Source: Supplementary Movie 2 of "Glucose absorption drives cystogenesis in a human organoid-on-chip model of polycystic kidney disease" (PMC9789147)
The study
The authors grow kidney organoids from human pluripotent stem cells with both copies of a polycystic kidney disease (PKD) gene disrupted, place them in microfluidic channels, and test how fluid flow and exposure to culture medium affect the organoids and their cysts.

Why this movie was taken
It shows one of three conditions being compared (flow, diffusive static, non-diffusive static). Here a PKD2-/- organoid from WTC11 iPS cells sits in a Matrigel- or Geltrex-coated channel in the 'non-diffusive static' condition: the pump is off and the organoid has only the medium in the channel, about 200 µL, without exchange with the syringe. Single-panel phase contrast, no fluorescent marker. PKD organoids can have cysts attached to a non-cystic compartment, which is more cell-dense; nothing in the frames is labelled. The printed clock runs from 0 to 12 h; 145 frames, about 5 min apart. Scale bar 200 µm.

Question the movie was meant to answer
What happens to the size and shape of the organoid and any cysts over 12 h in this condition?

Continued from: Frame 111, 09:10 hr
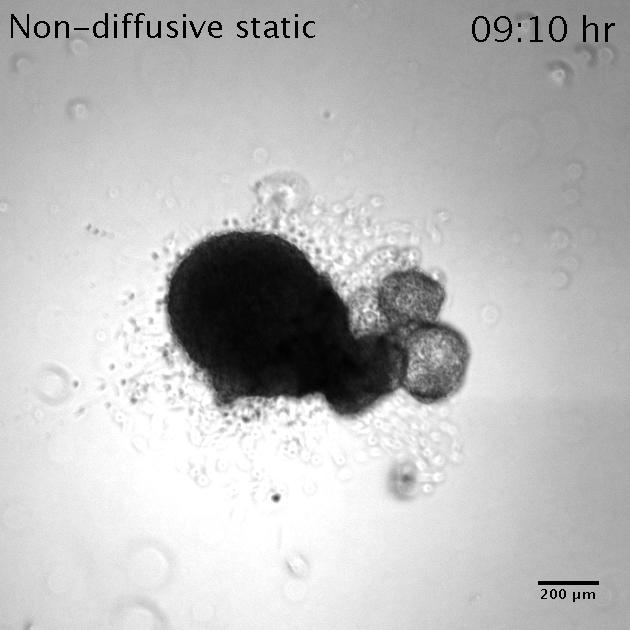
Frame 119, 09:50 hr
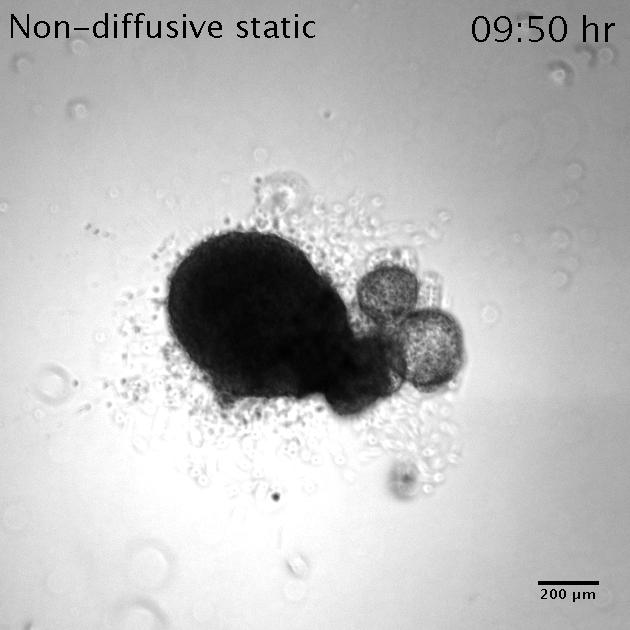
The cyst group keeps folding toward the dense body after the 09:10 swing, with no clear sign of net fluid gain. The upper cyst moves about 75-80 µm toward the body and its neighbour about 40 µm, mostly by 09:30 before slowing. The 04:30 jump largely reversed within 30 minutes, so the failure to spring back here suggests the flexible base has slackened or is being drawn in; sustained drift of medium could do the same. A tapered neck now shows between the upper cyst and the base, supporting a flexible attachment there.

The upper cyst ends slightly smaller, about 200 by 180 µm, within what turning could explain. The lower cyst stays about 265 µm long but looks oval and flattened on its outer side, perhaps slack or squeezed between its neighbours. The third compartment is almost entirely covered, so its volume can no longer be judged.

Outgrown cells below the cysts remain spread, many of them elongated, further weakening my stress-retraction idea.

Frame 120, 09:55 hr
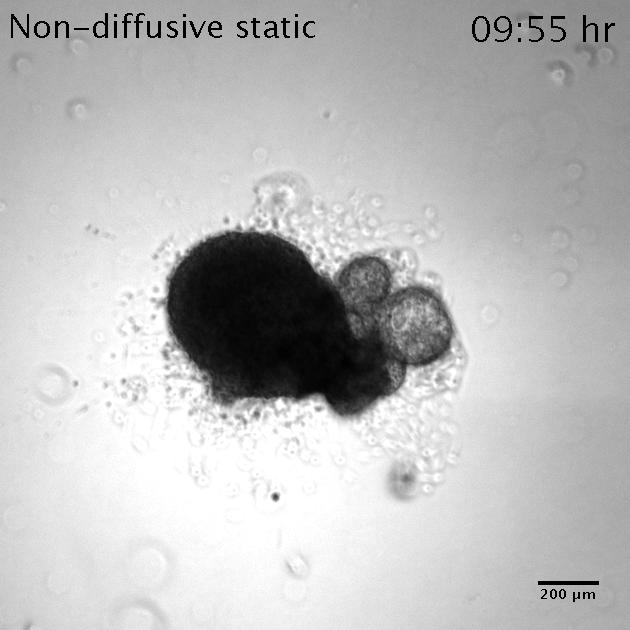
The cyst group has lurched again on its flexible base, further in toward the dense body, too fast for epithelial fluid transport to explain. In five minutes the upper cyst moves about 80-85 µm and now touches the body, and its neighbour moves about 90 µm, while the body and small lobe stay anchored. Stepwise motion, again after a slowdown, fits a pulse of medium or sudden release of tension better than steady contraction.

The upper cyst's rounded face shrinks from about 200 by 180 to 165 by 160 µm. Turning of a lopsided sac, partly tucked against the body, is more likely than abrupt emptying, though a leak is not excluded. Small translucent outlines between it and the body lie where the third compartment was last seen, so they are probably its remaining exposed part.

The lower cyst is rounder, about 240 by 260 µm, so the flattening I called possible slackness at 09:50 was probably its orientation or squeezing. Its departure uncovers a translucent bulge on the dense lobe, about 65 by 120 µm, probably a small additional cyst. Part of it already showed at 09:50, so it was revealed rather than newly formed. Outgrown cells still hold a smooth edge near where the lower cyst's flank had been, so they had probably spread beneath or against it.

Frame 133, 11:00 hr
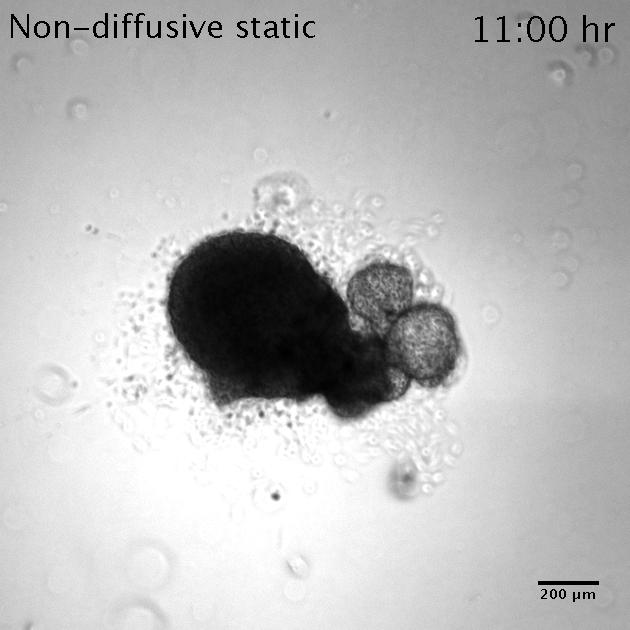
The cyst group holds almost still for nearly an hour, then swings back out from the dense body, undoing much of the 09:55 lurch. Both outer cysts move about 60-65 µm, most of it between 10:50 and 11:00, while the body and small lobe stay anchored. This springing back weakens my 09:50 suggestion that the base had slackened or was being drawn in. Elastic connecting tissue that stores strain and then releases it fits better, although a pulse of medium could do the same.

The upper cyst's face returns from about 165 by 160 to 210 by 200 µm, widening slowly before the swing. That argues against lasting emptying at 09:55 and supports an irregular sac turning. Refilling is possible, but it only regains its earlier size.

The lower cyst measures about 240 by 270 µm, with a faceted outer edge, so its epithelium shows no clear net secretion or absorption. Its small oval outline is gone, as expected for a wall fold or an overlapping vesicle. The third compartment remains mostly hidden.

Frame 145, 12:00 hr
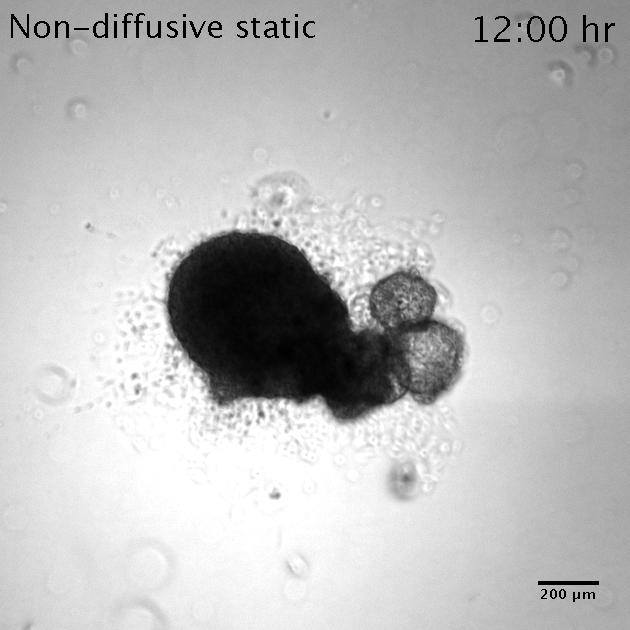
The cyst group swings once more outward from the dense body, after drifting out about 25-30 µm by 11:15 and back by about 11:25. Between 11:40 and 11:50 the upper cyst moves some 60 µm and its neighbour about 40 µm in a similar direction around the anchored lobe, and the upper one moves another 20-25 µm by 12:00. Another sudden step after a quiet spell fits stored tension being released at the flexible base, or a pulse of medium; epithelial fluid transport is too slow for it.

The upper cyst remains about 215-220 by 180-190 µm. The lower appears narrower but as long, about 230 by 275 µm, with creases and a small bulge at its far end, while the lobe hides part of its base. Turning, or an underfilled wall folding, could produce this.

Over 12 hours, no cyst shows sustained swelling. The upper cyst's projected area ends roughly a quarter below its start, and its wall has stayed more opaque since about 01:20 whichever face it shows. Rotation alone explains that poorly, so modest early fluid loss with wall thickening or folding is plausible; the third compartment is too hidden to judge. The dense body keeps its size, so any secretion into the cysts was balanced or too slow to register here.

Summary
In PKD2-/- kidney organoids, epithelium encloses fluid-filled cysts whose volume depends on fluid entering and leaving the lumen and on wall growth and stretch. Here a dense body about 550 µm across stays anchored, with two outer cysts and a third, partly hidden compartment beyond a smaller dense lobe. From 00:00 to 02:00 the outer cysts pivot on what is probably a flexible base, and between about 00:50 and 01:20 the upper one becomes smaller in outline and lastingly more opaque. A large cystic structure appears beside the body at 01:55 and is gone by 02:30, probably a drifting cyst or fragment. The cysts then alternate between quiet spells or slow creep and sudden swings (04:30, 05:50, 09:05-09:10, 09:55, 10:50-11:00, 11:40-11:50), several of them later reversed. These steps are too fast for epithelial transport; released tissue tension or pulses of medium fit better. Meanwhile the third compartment tilts with its neighbours and loses visible area, and the lobe extends over the base of the cysts. No cyst shows sustained swelling.

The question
Largely answered for this organoid, though not for the cause. Over 12 h with limited medium, the dense body keeps its size but becomes more angular along its lower edge, and the cysts do not grow in any sustained way; the projected outline of the whole organoid ends within a few percent of its start. The upper cyst's projected area ends roughly a quarter below its start (compare 00:00 and 12:00). The lower cyst goes from about 240 µm round to roughly 230 by 275 µm, creased and less regular. The third compartment appears smaller at 08:00 than at 04:00, but the lobe covers its foot, and at 12:00 it is mostly hidden. Modest fluid loss from the upper cyst is plausible; rotation, overlap and a single focal plane prevent a volume measurement. In the companion diffusive-static movie, where the organoid is exposed to 25 mL of medium, the projected area grows by almost 60% by 09:30 as the cyst clears and tightens; the cyst then collapses abruptly near 09:50 and starts to refill. The contrast fits a dependence on exposure to medium, but one organoid per condition cannot show that limited medium is the cause.

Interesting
1. The cysts swing in steps of about 40-90 µm around a fixed lobe. Strained connecting tissue, or outgrown cells gripping the cyst walls, may store and release tension, or medium may pulse. The movement is certain, the cause is not. Tracer beads would reveal fluid motion; blebbistatin would test myosin-driven tension.

2. Both outer cysts are more opaque at 12:00 than at 00:00, the upper changing within about half an hour before 01:20 and the lower gradually, mainly late. The upper stays opaque in every orientation, so rotation alone is a poor explanation. Slackening epithelium could fold and thicken, the reverse of the clearing seen in the swelling companion cyst. Moderate confidence. Three-dimensional imaging with a membrane label and a luminal dye would separate wall thickening from volume loss.

3. The dense lobe's opaque area grows by about a quarter, and at 09:55 a translucent bulge about 65 by 120 µm is uncovered on its edge. The lobe may be spreading or rotating, and the bulge may be a small cyst long hidden behind the lower one. Moderate confidence for the structure, low for its origin. Confocal stacks over time would show whether it forms or is only revealed.

4. The outgrown cells look rounder and more granular at 12:00 than the flatter sheet at 00:00, although some elongated again around 09:10. They may be retracting or dying as the medium is depleted; out-of-focus debris elsewhere keeps the same sharpness, so a focus shift is less likely. Low confidence. A viability dye, glucose and lactate measurements, and returning fresh medium would test this.

